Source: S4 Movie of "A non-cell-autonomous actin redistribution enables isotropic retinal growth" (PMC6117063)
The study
The authors measure cells and tissue in 3D in the retinal neuroepithelium of zebrafish embryos, from about 20 to 48 hours post fertilization. This is a pseudostratified epithelium: cells reach from the apical to the basal side, and nuclei lie at different heights. They ask how cell shape, proliferation and actin relate to tissue shape during growth.

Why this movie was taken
It is part of the description of embryos lacking histone deacetylase 1 (hdac1−/−), in which retinal cells keep proliferating and do not enter differentiation. One live hdac1−/− embryo is filmed in a single panel. It was injected with Ras-GFP RNA, which marks cell membranes and was meant to label cells uniformly; signal is shown in black on white. The printed clock (h:min) runs from 00:00 to 24:00, about 15 min per frame if evenly spaced; the embryo's age at 00:00 is not stated. Live imaging was probably by light sheet microscopy. Scale bar 50 µm.

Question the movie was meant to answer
What does the retinal neuroepithelium of an hdac1−/− embryo look like over time?

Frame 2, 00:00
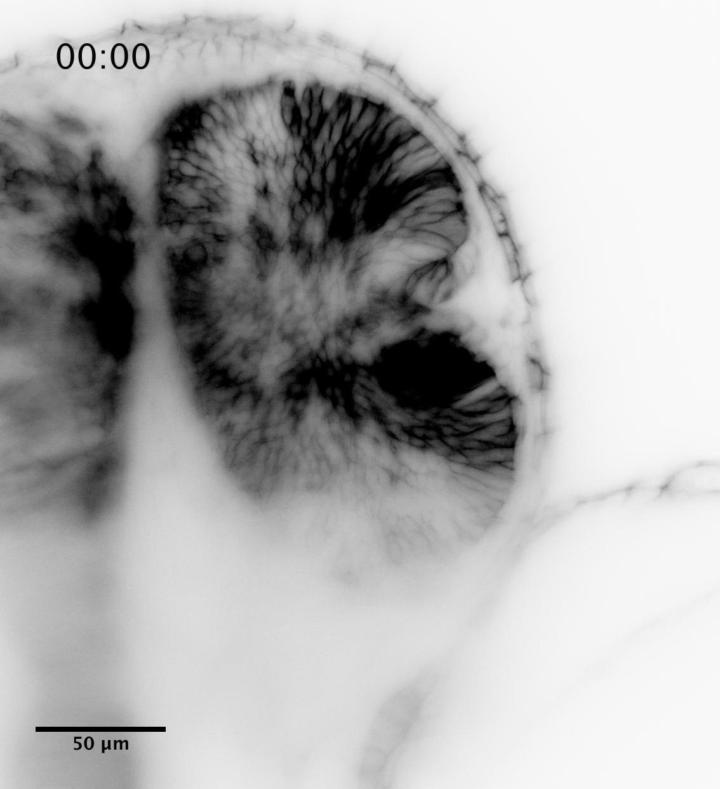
The tissue is the retinal neuroepithelium, a single layer of elongated progenitors. Their apical ends face the outside of the optic cup, towards the brain and pigmented epithelium, and their basal ends face the lens. Nuclei stack at different depths and move to the apical surface to divide, so proliferation packs the layer ever more tightly unless the cells lengthen or the surface expands. Normally, progenitors begin leaving the cycle to become neurons at roughly one to one and a half days, which relieves that crowding. Other work indicates that Hdac1 promotes this exit by restraining Wnt and Notch signalling. The mutant therefore asks what happens to tissue shape when proliferation continues without differentiation.

At the start, the eye is already a cup beside the brain beneath thin epidermis. Ras-GFP outlines slender, closely packed cells running radially, and their orientation turns around the rim, so epithelial organization is intact here. No neuronal layers are evident and the outer contour is mostly smooth, although this marker does not report cell identity or cycling. A compact, intensely labelled mass near the cup opening could be lens or strongly expressing retinal cells. The patchy signal elsewhere probably reflects uneven RNA inheritance and imaging depth, not different cell states.

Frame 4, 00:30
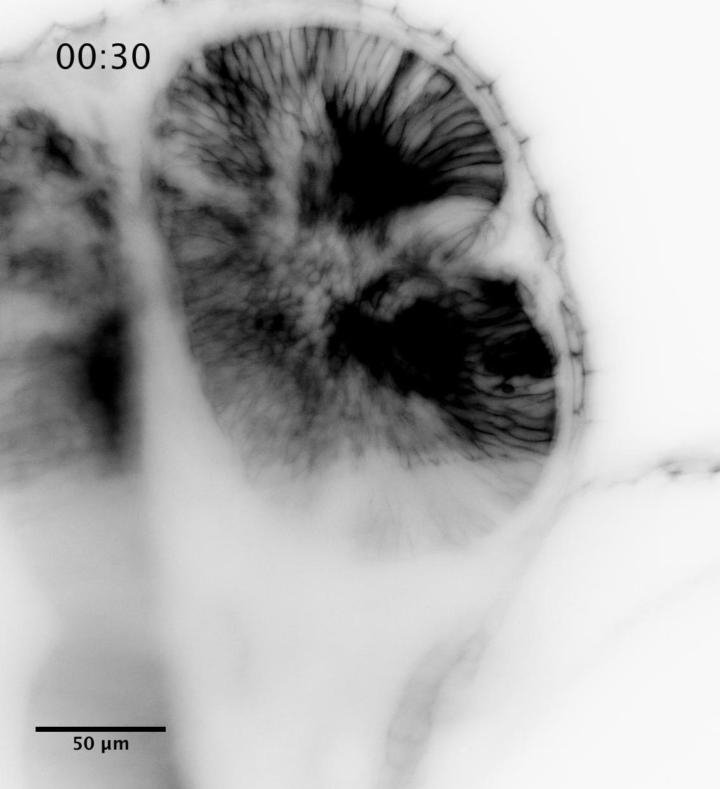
The progenitors keep their elongated, radial form, and nothing here shows the tissue itself remodelling yet. The eye and overlying epidermis shift together by some 15 µm. In the first quarter hour, the oblique outlines in the lobe farther from the yolk give way to long profiles converging from its smooth apical edge on a dense interior. That is too fast and coordinated for growth or new Ras-GFP synthesis. More likely, embryo drift brought a different section into view, now cutting these cells lengthwise. Small closed outlines near the cup's centre probably mark cells crossing the plane.

The dense interior of each lobe probably reflects tightly packed basal processes, with high membrane area per volume, combined with uneven RNA inheritance. The mass I called possibly lens now appears continuous with radial cells reaching the outer surface, so strongly expressing retinal cells are likelier. A pale cleft between the lobes persists; I cannot tell whether it is the lens opening or the choroid fissure.

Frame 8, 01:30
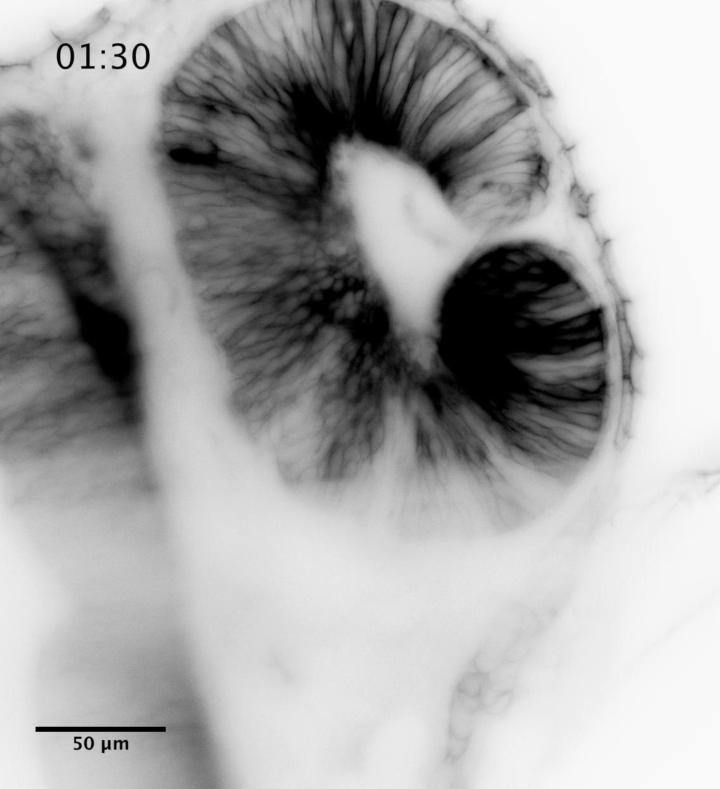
The retina is still a coherent cup, and the change is mostly in where its curved wall is being sectioned. From 01:00 a weakly labelled space comes into view where cell outlines filled the centre at 00:45, and by 01:15 it is clear. Brain, epidermis and yolk-side cells change or shift over the same period, so continued drift explains this better than cells dying or tearing apart.

The progenitors now span the wall from their outer apical ends to this space, and the densest membrane signal in the lobe farther from the yolk lies along its inner border. That supports converging basal processes. The pale cleft leads into this space, which is probably the cup's interior between its basal surfaces. Its faint curved outline could be lens surface or invading vessel cells, so lens opening versus choroid fissure remains unresolved. The wall shows no obvious layering, but its apical edge is no longer even: a shallow step has appeared where the brain-facing wall turns toward the yolk. That may be a first apical indentation, or just a new level through an uneven surface.

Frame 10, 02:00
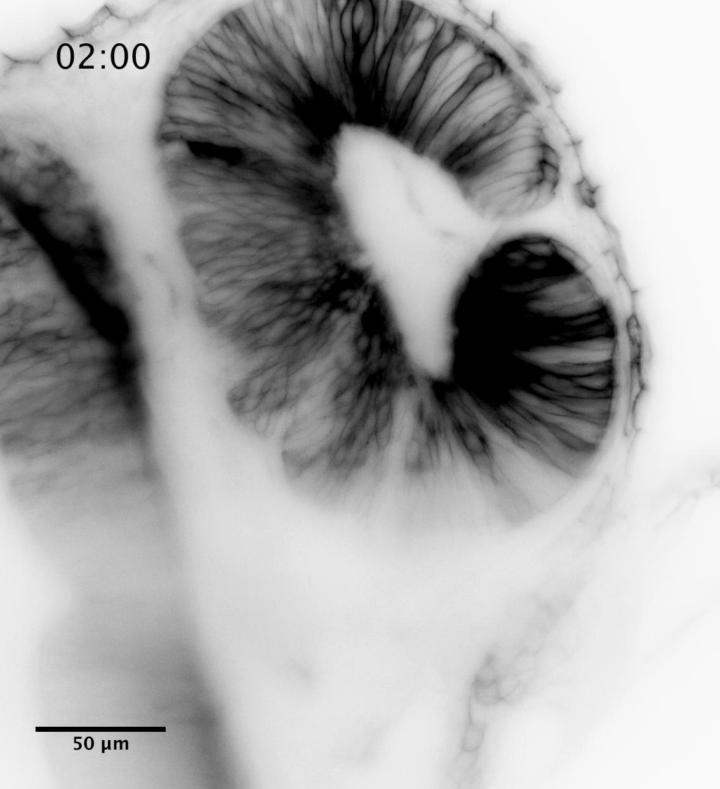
Most of the retinal wall keeps its form over this half hour: progenitors still converge from the apical surface on a dense inner border. Near the yolk, however, the step in the brain-facing wall becomes a V-shaped apical notch about 10 µm deep, with a pale streak running inward from it. The sheet is probably indented there, although the section is still moving. The cup's interior now reaches deeper between the lobes, and its once hazy tip is sharply bounded. Because brain and epidermal outlines shift too, continued drift is the likelier cause of that than real opening of the cavity.

One very strongly labelled cell on the brain-facing side may show nuclear movement. At 01:30 its compact body lies close to the apical surface; by 02:00 it is elongated and about 7 µm more basal. Progenitors normally move nuclei basally after apical division, so this fits, but I see no division and sectioning could produce the same shift.

The cavity holds only thin, faint strands leading toward the cleft, and no cellular ball. That tilts me towards choroid fissure with invading cells, although a weakly labelled lens remains possible.

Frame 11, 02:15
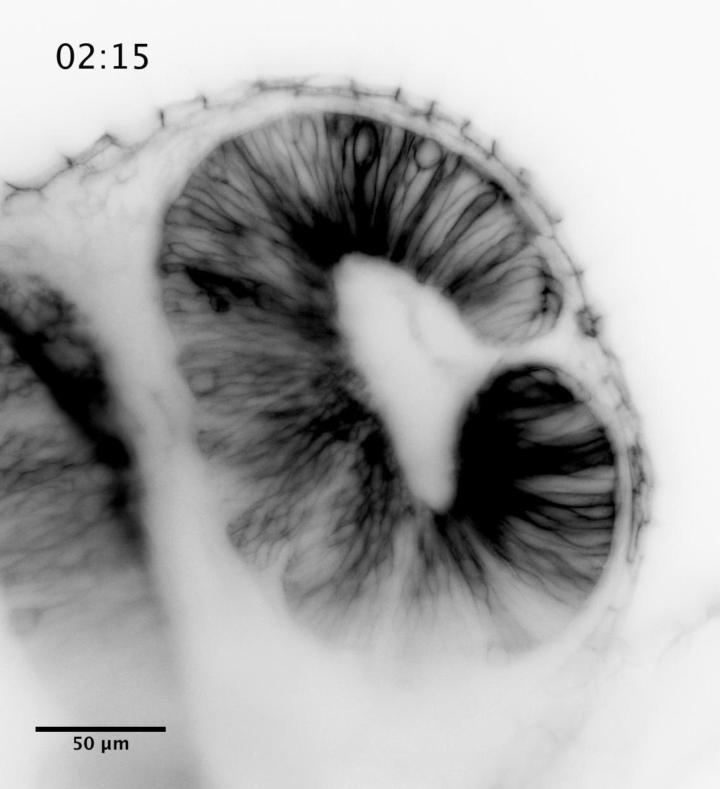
The progenitors continue to divide, most likely, within an otherwise stable epithelium. Near the apical surface of the lobe farther from the yolk, two cells now have rounded or oval outlines among slender neighbours, one roughly 10 µm across. Progenitors round up apically for mitosis, so these are good mitotic candidates. Without a chromatin marker or a visible cleavage I cannot confirm it, and the edge of view cut this region at 02:00, so I cannot time the rounding.

The retina, brain and epidermis all sit about 50 µm lower in the view, while the cup's interior keeps its length and shape, so the embryo or view was repositioned and the tissue did not grow. The far lobe's apical contour, now fully exposed, is smooth and unfolded, with the wall there roughly 50 µm thick. The notch in the brain-facing wall near the yolk survives the repositioning, so that part of the apical surface is probably truly indented.

The strongly labelled brain-facing cell now looks branched, with a second lobe beside it. It may be more than one cell, which weakens my earlier reading of a single nucleus moving basally.

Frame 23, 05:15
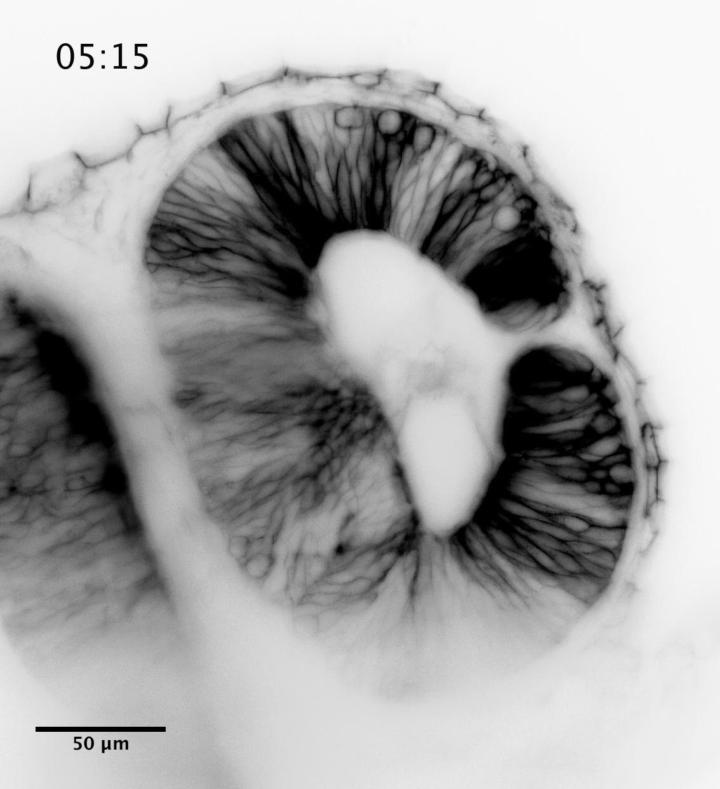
The progenitors appear to be still cycling, and their divisions now mark out a pocket of apical surface. Rounded cells roughly 8 to 10 µm across come and go along the outer edge while neighbours stay slender: a cluster at the brain-ward end of the far lobe and a lone one on the brain-facing wall at 02:45, several at the far lobe's edge by 05:15. Most striking, six or more line the brain-facing notch near the yolk at 04:30 and run inward from its mouth for about 20 to 25 µm; most have gone by 05:15. Progenitors normally round up at the apical surface, so the notch is probably the mouth of an apical infold, though cells in obliquely cut wall, or dying, could look alike. No complete division is traceable.

The cup's interior broadens and the yolk-side wall thins from about 60 to 50 µm, while the outline widens only about 6%; slow drift through a curved wall could explain all three. Strongly labelled cells fill the far lip of the cleft, through drift or movement around the rim. A faint curved boundary encloses a clear pocket, but it has no cell outlines, unlike the lens in a companion film of another mutant labelled the same way, so lens is unlikely.

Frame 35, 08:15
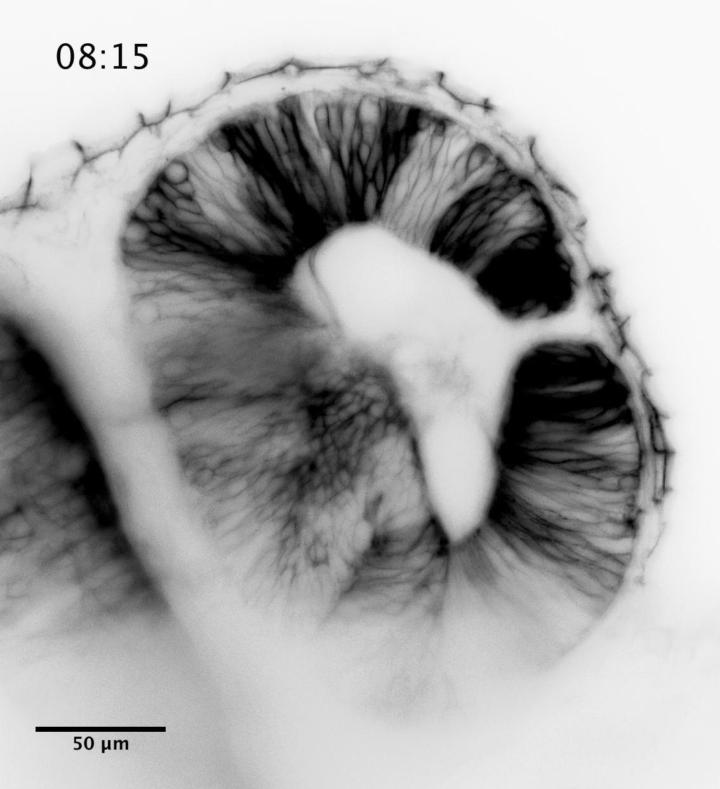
The brain-facing epithelium is now probably folded deeply where it approaches the yolk. By 06:00 the earlier apical notch continues inward as a straight seam about 35 µm long, and cells on its two sides meet it at different angles. Rounded cells 8 to 12 µm across sit at its inner end at 05:45 to 06:15, and one remains at 06:45, only about 25 µm from the cup's interior. They are too deep for the outer apical edge but well placed if the apical surface is folded inward there, so most are probably mitotic. Some could be dying, and an oblique cut near the optic stalk could mimic a seam. The seam persists through 08:15.

Elsewhere the wall stays a single, unlayered sheet. The far lobe remains about 48 to 51 µm thick with radial cells while the outline widens by roughly 6%, mainly toward the brain, so added progenitors could be expanding the surface, with drift contributing. Rounded cells also appear on the brain-facing wall at 06:45 and at the far lobe's brain-ward edge by 07:45.

The clear inner pocket narrows from about 35 to 26 µm while the cavity extends brain-ward, where a thin curved strand emerges: vessel, detached basal matrix or, less likely, lens surface.

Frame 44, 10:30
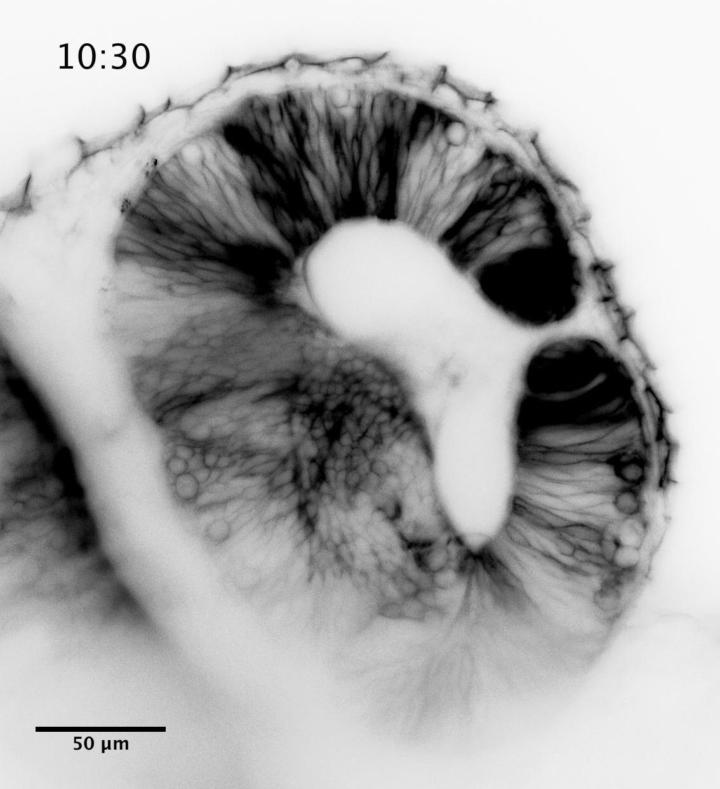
The epithelium probably keeps adding cells by apical division, now most conspicuously in the yolk-side wall. One rounded cell stands at its apical edge by 09:15, adjoining rounded profiles lie there by 09:45, and a row of about four or more, roughly 8 to 10 µm each, lines it by 10:30. The adjoining profiles could be sister cells, though no cleavage is traceable. This reverses any hint of fewer rounded cells here.

The folded region near the yolk also stays active. The straight seam gives way from 09:45 to a ragged, strongly labelled cluster with rounded cells, closer to the cup's inner tip; these could be dividing on the folded surface, though its raggedness leaves cell death possible. Further along the brain-facing wall, two strongly labelled rounded cells stand at the apical edge at 09:30 and others gather by 10:15. By then a dense band of cells arches over a paler group beside them, a second place where the sheet may be starting to bend.

The outline widens by about another 5%, while the yolk-side and far walls stay about 50 µm thick and radial, favouring surface expansion over thickening there. At the yolk-side lip of the cleft, strongly labelled cells change from straight to arched profiles, so the rim may be curling inward, or it is being cut differently.

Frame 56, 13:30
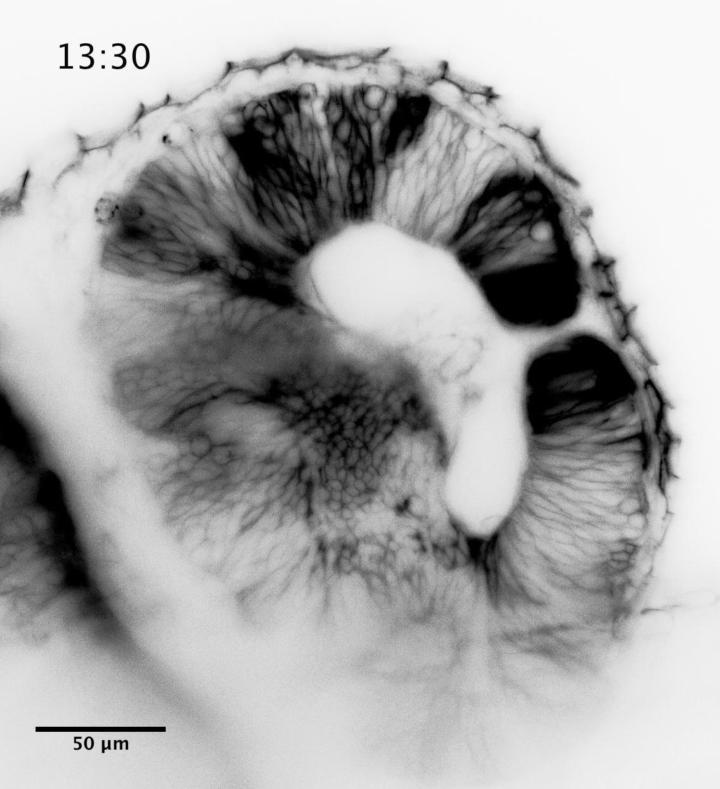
The brain-facing epithelium probably begins to bend at a second place. The band of cells there now forms a clear arch, with cells beneath fanning around it, and by 12:15 the apical outline dips in beside a rounded bulge. By 13:30 the dip holds a pale pocket roughly 15 µm deep containing a few faint outlines, so it is either a true indentation or a patch of weakly labelled cells. Small closed outlines between it and the cavity show cells cut end-on, meaning this wall is sectioned obliquely.

The brain-facing edge meanwhile moves outward by about 7 to 12 µm, while the far lobe's wall stays near 50 to 56 µm and its cells radial and unlayered.

The yolk-side row of rounded cells has mostly dispersed. One far-lobe cell rounds up at the apical edge between 12:45 and 13:30, as expected of entry into mitosis. The lobe's dense sectors resolve into spindle-shaped cells bulging at different depths, probably where nuclei sit. A granular round body protrudes at the brain-ward apical corner, possibly a dying cell being extruded.

Fine looping strands sharpen where the cleft enters the cavity, favouring invading mesenchymal or vessel cells. The arched profiles at the yolk-side lip do not progress into a fold, weakening my suggestion of rim curling.

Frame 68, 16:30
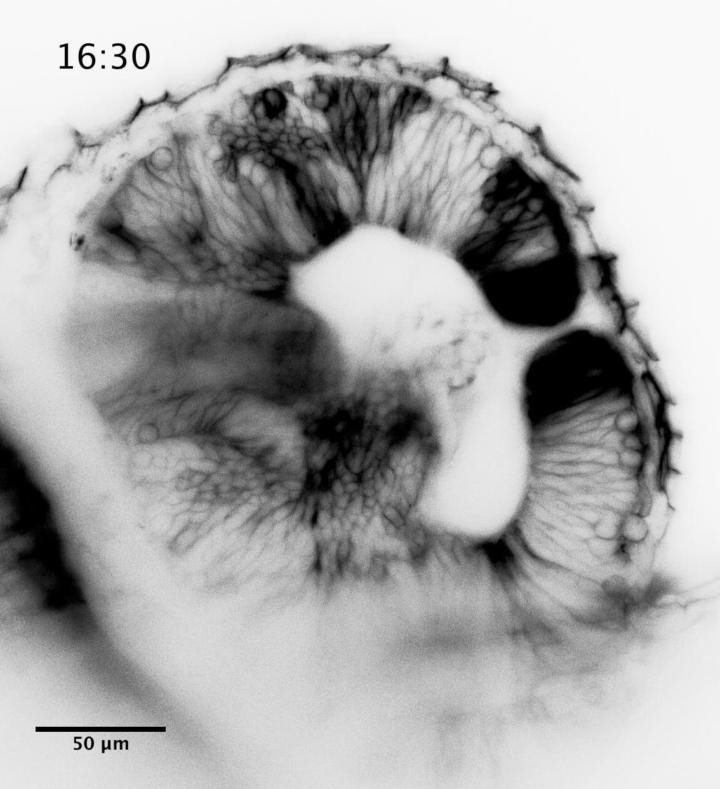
The epithelium loses its even order at two places, as expected if continued proliferation adds area faster than the sheet can absorb it. In the brain-facing wall the apical dip grows into a pale sector, about 18 µm deep by 14:00, that fills with small polygonal outlines by 15:30 to 16:30. Those are probably weakly labelled progenitors seen end-on, so the surface there is tilted or infolded rather than empty.

In the brain-ward part of the far lobe, straight, strongly labelled progenitors bow apart by 15:00, and small polygonal outlines spread through much of the apical half by 16:30, while processes below still converge basally. Flanking cells stay radial and the epidermis hardly moves, so drift alone is less likely, though an oblique cut or local cell mixing remains possible. The basal border becomes angular nearby, and the wall there is about 56 to 59 µm thick, so cells also lengthen a little.

Division probably continues. Two rounded cells about 9 µm across touch at the far lobe's apical edge at 14:15, where one stood at 14:00, and are no longer a pair at 14:30; they are good candidates for sisters. Rounded cells, including an adjoining pair, line the yolk-side surface at 16:30. The brain-ward edge moves outward another 5 to 7 µm.

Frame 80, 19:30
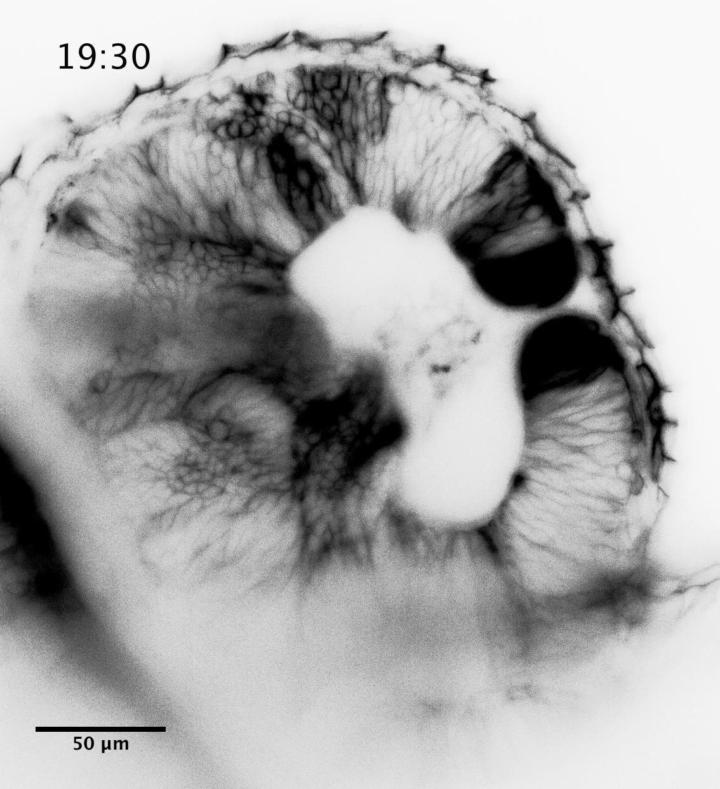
The proliferating epithelium continues to lose its even curvature. In the far lobe, the polygonal profiles retreat to a patch near the apical edge, above a streak of oval cells. By 18:00 small pale gaps break up that patch's apical edge, and by 19:30 a narrow, weakly labelled channel with small round cells runs obliquely between the streak and the neighbouring wedge of cells. A shallow apical indentation may be starting, but weakly labelled cells or an oblique section could look the same.

The basal side bends too. From about 17:15 the far lobe's basal border develops a small kink where basal processes bunch densely, and it sharpens by 19:00. The arch in the brain-facing wall persists, with cells fanning around it, and polygonal outlines remain beneath. Both fit local buckling of a crowded sheet about 55 to 60 µm thick in the far lobe. The cavity's abrupt widening between 18:30 and 19:00, leaving a dense lobe of the brain-facing wall jutting into it, looks more like a section shift.

A small, strongly labelled body appears on the yolk-side wall's basal border from about 17:15, perhaps a vessel cell or a misplaced retinal cell. Division probably persists: a row of rounded cells appears along the far lobe's edge at 19:00 and is gone by 19:30, and yolk-side ones become sparse. The strands near the cleft rearrange, favouring motile vessel or mesenchymal cells.

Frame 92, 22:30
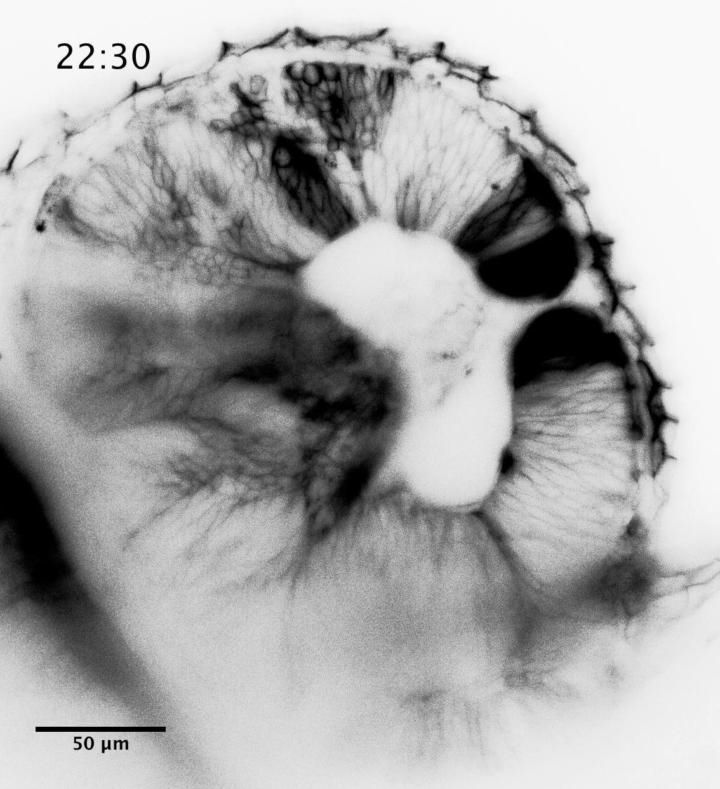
The far lobe's disordered sector now breaks its smooth apical outline. Between about 20:30 and 21:30 a pale gap opens from the space beneath the epidermis, a few micrometres wide at its neck and about 24 µm deep, beside a wedge of strongly labelled cells whose flank becomes a free, rounded shoulder. No membrane crosses its mouth and it is as clear as that space, so a real apical indentation is likely, though very weakly labelled cells could line it. A ragged group and a ring-shaped cell stand in it; the ring stays for hours without dividing, too long for an ordinary mitosis, so it may be extruded or dying. Compact specks nearby fit some death, unconfirmed without a death marker.

Crowding also continues. Next to the gap the far lobe's basal border moves outward from the epithelium into the cavity while its apical edge stays nearly fixed, thickening the wall from about 55 to 62 µm. The adjacent sector's basal border hardly moves, so this is local lengthening or filling of a basal hollow, not thickening of the whole lobe. The cavity shrinks from several sides, so a section shift could contribute. Rounded cells, probably mitotic, become conspicuous in the wedge from 21:00. The basal kink softens and the brain-facing arch blurs.

